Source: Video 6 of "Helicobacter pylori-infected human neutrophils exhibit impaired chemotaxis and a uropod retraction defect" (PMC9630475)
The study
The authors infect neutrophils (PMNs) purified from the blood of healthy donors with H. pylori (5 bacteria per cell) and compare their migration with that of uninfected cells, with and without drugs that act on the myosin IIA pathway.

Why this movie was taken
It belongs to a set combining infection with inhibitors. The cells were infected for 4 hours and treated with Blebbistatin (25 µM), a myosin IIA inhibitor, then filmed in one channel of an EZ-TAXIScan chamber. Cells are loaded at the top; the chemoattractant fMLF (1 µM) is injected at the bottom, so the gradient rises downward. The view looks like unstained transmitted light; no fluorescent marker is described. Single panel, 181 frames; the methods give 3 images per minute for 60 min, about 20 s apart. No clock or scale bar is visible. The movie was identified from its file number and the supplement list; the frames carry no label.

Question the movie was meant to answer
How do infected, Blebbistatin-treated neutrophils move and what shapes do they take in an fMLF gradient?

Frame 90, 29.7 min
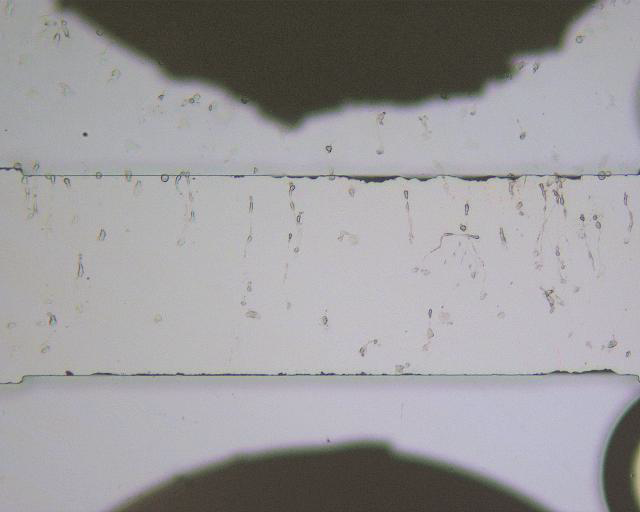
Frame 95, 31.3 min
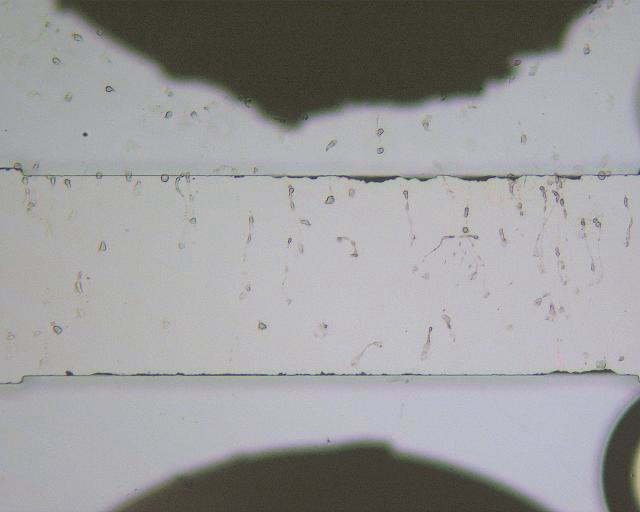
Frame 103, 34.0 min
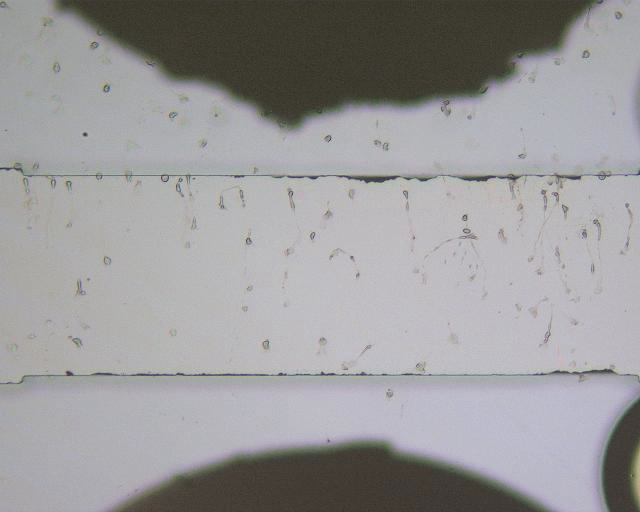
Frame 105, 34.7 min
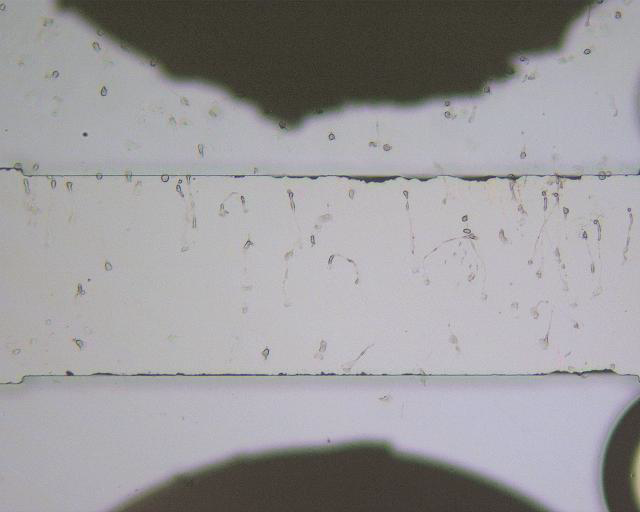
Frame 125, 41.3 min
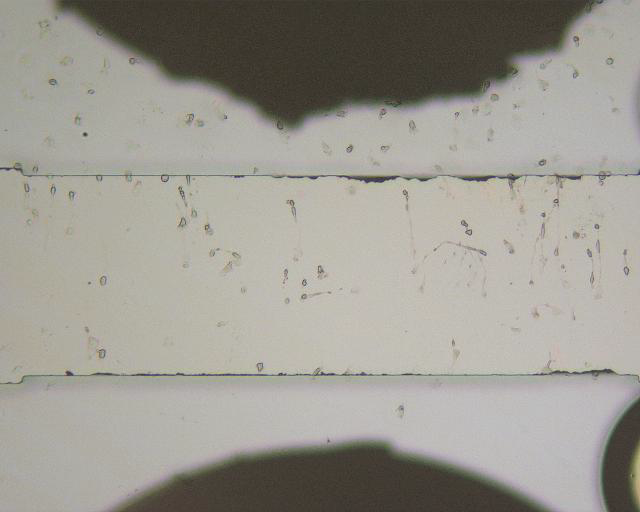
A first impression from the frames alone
One cell apparently advances as two parallel, linked fronts for more than ten minutes. Seen: an elongated loading-side cell forms an arch with both ends toward the channel by 30.3-30.7 min; the ends enter from about 32 min, cover 20-28% of the channel together by 41 min and remain linked, then become uneven after one meets a compact cell. Usually competition for polarity components leaves a single front quickly. Inference: both fronts read the gradient independently while the bridge fails to pass enough mechanical or chemical inhibition between them. The long coexistence at similar speeds is the unexplained part.

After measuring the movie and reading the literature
Single neutrophils split into two linked crawling fronts
A white blood cell crawling toward an attractant split into two fronts joined by a thin strand, and both kept advancing for about nine minutes; seven other cells in this study show a similar shape, but what causes it was not tested.

Not testable here: whether each strand is one cell (no nuclear or membrane label), whether each front reads the gradient alone, and whether drug or infection raises the frequency.

What is seen is firm. In the infected, Blebbistatin-treated movie one compact cell is followed from frame 74 to 87, pales, and is an arch by frame 92 with no partner arriving. Its two ends enter the channel at frame 97 and descend on a thin strand that beats matched empty paths in 24 of 27 frames. The test is imperfect: 12 of 48 pairs of separate cells also pass, so the case rests on the long run of frames and the images.

The first reader's numbers need repair. At 41 min both ends are at 38-39% of the channel. The left end leads, stalls, and is passed; they nearly meet at frames 121-122 and part again. The uninterrupted two-front phase is 8.7 min, and identity is uncertain after about frame 126.

I found 8 arch or T-shaped cells in 5 of 6 movies, without an exhaustive count. A one-body origin was followed in 5 of 8. Both ends advanced for more than 5 min in 3 of 8: A, B and a Video 1 cell. In C and a Video 2 cell one side won; B left a piece behind; the Video 1 cell came apart, its left piece moving on and its right piece advancing briefly before looking small and pale.

Two of the 8 had no drug, so Blebbistatin is not needed for an arch. Only 1 of 8 had neither drug nor infection, and it split where it ran onto debris. I therefore claim no spontaneous splitting in untreated, uninfected cells. Video 10 showed none in nine frames.

Independent sensing stays open. Sister-front correlations of -0.07 to -0.11 fall inside the range for 341 unlinked pairs (-0.39 to 0.41). That agrees with independence but cannot exclude weak competition; the stall and catch-up in A is only suggestive.

The source paper shows fixed dumbbell cells ruffling at both ends under ROCK inhibitor (text) and explains elongated shapes by failed uropod retraction; Figure 6 adds fixed two-ended shapes but no time course. The nearest opened paper, PMC10150694, describes competing fronts at a channel fork. What remains new is the unforced course over minutes, with different endings, in a few primary cells. A new case of a known kind; a nuclear label and a blinded count per condition would settle it.

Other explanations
1. Two neutrophils stuck together, about 12%. For: no nuclear stain; A is pale near the lip at frames 88-91; cells tangle in Video 8 and later in Video 6; 25% of separate pairs pass the bridge test. Against: one body precedes the arch in 5 of 8 cells, in focus in the channel for B, C and Video 2. Nuclear staining, the deciding test, cannot be run.
2. Obstacle splitting as the main cause for A, about 12%. For: the Video 1 cell splits on debris at frames 75-79; debris sits on the lip where A crosses. Against: A is an arch before it touches the lip; B, C and Video 2 show no visible debris.
3. Independent gradient sensing with insufficient inhibition (the first reader's inference): not decided. The correlations fit it, being no different from unlinked cells, but 14-23 steps would also miss weak competition. A's stall and catch-up suggests competition by eye only and is not supported by the correlation.
4. Image artefact, about 1%.

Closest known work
Nearest opened: PMC10150694 (passages). HL60 neutrophil-like cells split into two competing fronts at a channel fork, stretching weakens both fronts, commitment is late, and cells do not tear. Same: one cell, two fronts. Differs: forced fork, cell line; here primary cells in an open gradient, minutes of joint advance in 3 cells, and one cell (on debris) that came apart.
PMC9630475 (source, opened): fixed dual-ruffle dumbbells with Y-27632; no time course.
Not opened, abstract text from search only: PMC4900667 (membrane tension limits secondary fronts), PMC7265309 (actomyosin retraction keeps dendritic cells coherent), PMC11795228 (RhoA or Cdc42 loss gives multiple pseudopods), PMC3808352 (uropod retraction defect without filamin-A).
PMC3308728 was unavailable. Myosin-II-null Dictyostelium fission and neutrophil cytokineplasts are recalled leads; searches 29 and 31 found no matching paper.
Left as new: the unforced, minutes-long course with different endings in primary neutrophils.

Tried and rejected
Went against my reading: (a) 12 of 48 separate cell pairs pass the bridge test; (b) a stricter bridge test (25th percentile) failed for A at frames 100, 102 and 112 in its reading against the null, and for Video 1 in most frames from 88 to 100; the median test still failed A at 102, 122 (too close to measure) and 126, and Video 1 at 94 and 98; (c) sister correlations do not differ from unlinked cells, so they give no sign of competition; (d) the only cell with neither drug nor infection hit debris; (e) no arch in Video 10.
Rejected: uniqueness to one cell; steady equal speeds; that drug is necessary for an arch (Videos 1 and 2, two cells). A check gave no output and was rerun smaller as a check. The tracker lost the left Video 1 piece after about frame 115 and probably jumped to another cell from the right piece after 119, so later positions are not used. No rate per condition: cell density differs, one movie per condition, sampling by eye. No micrometre values: no scale bar.

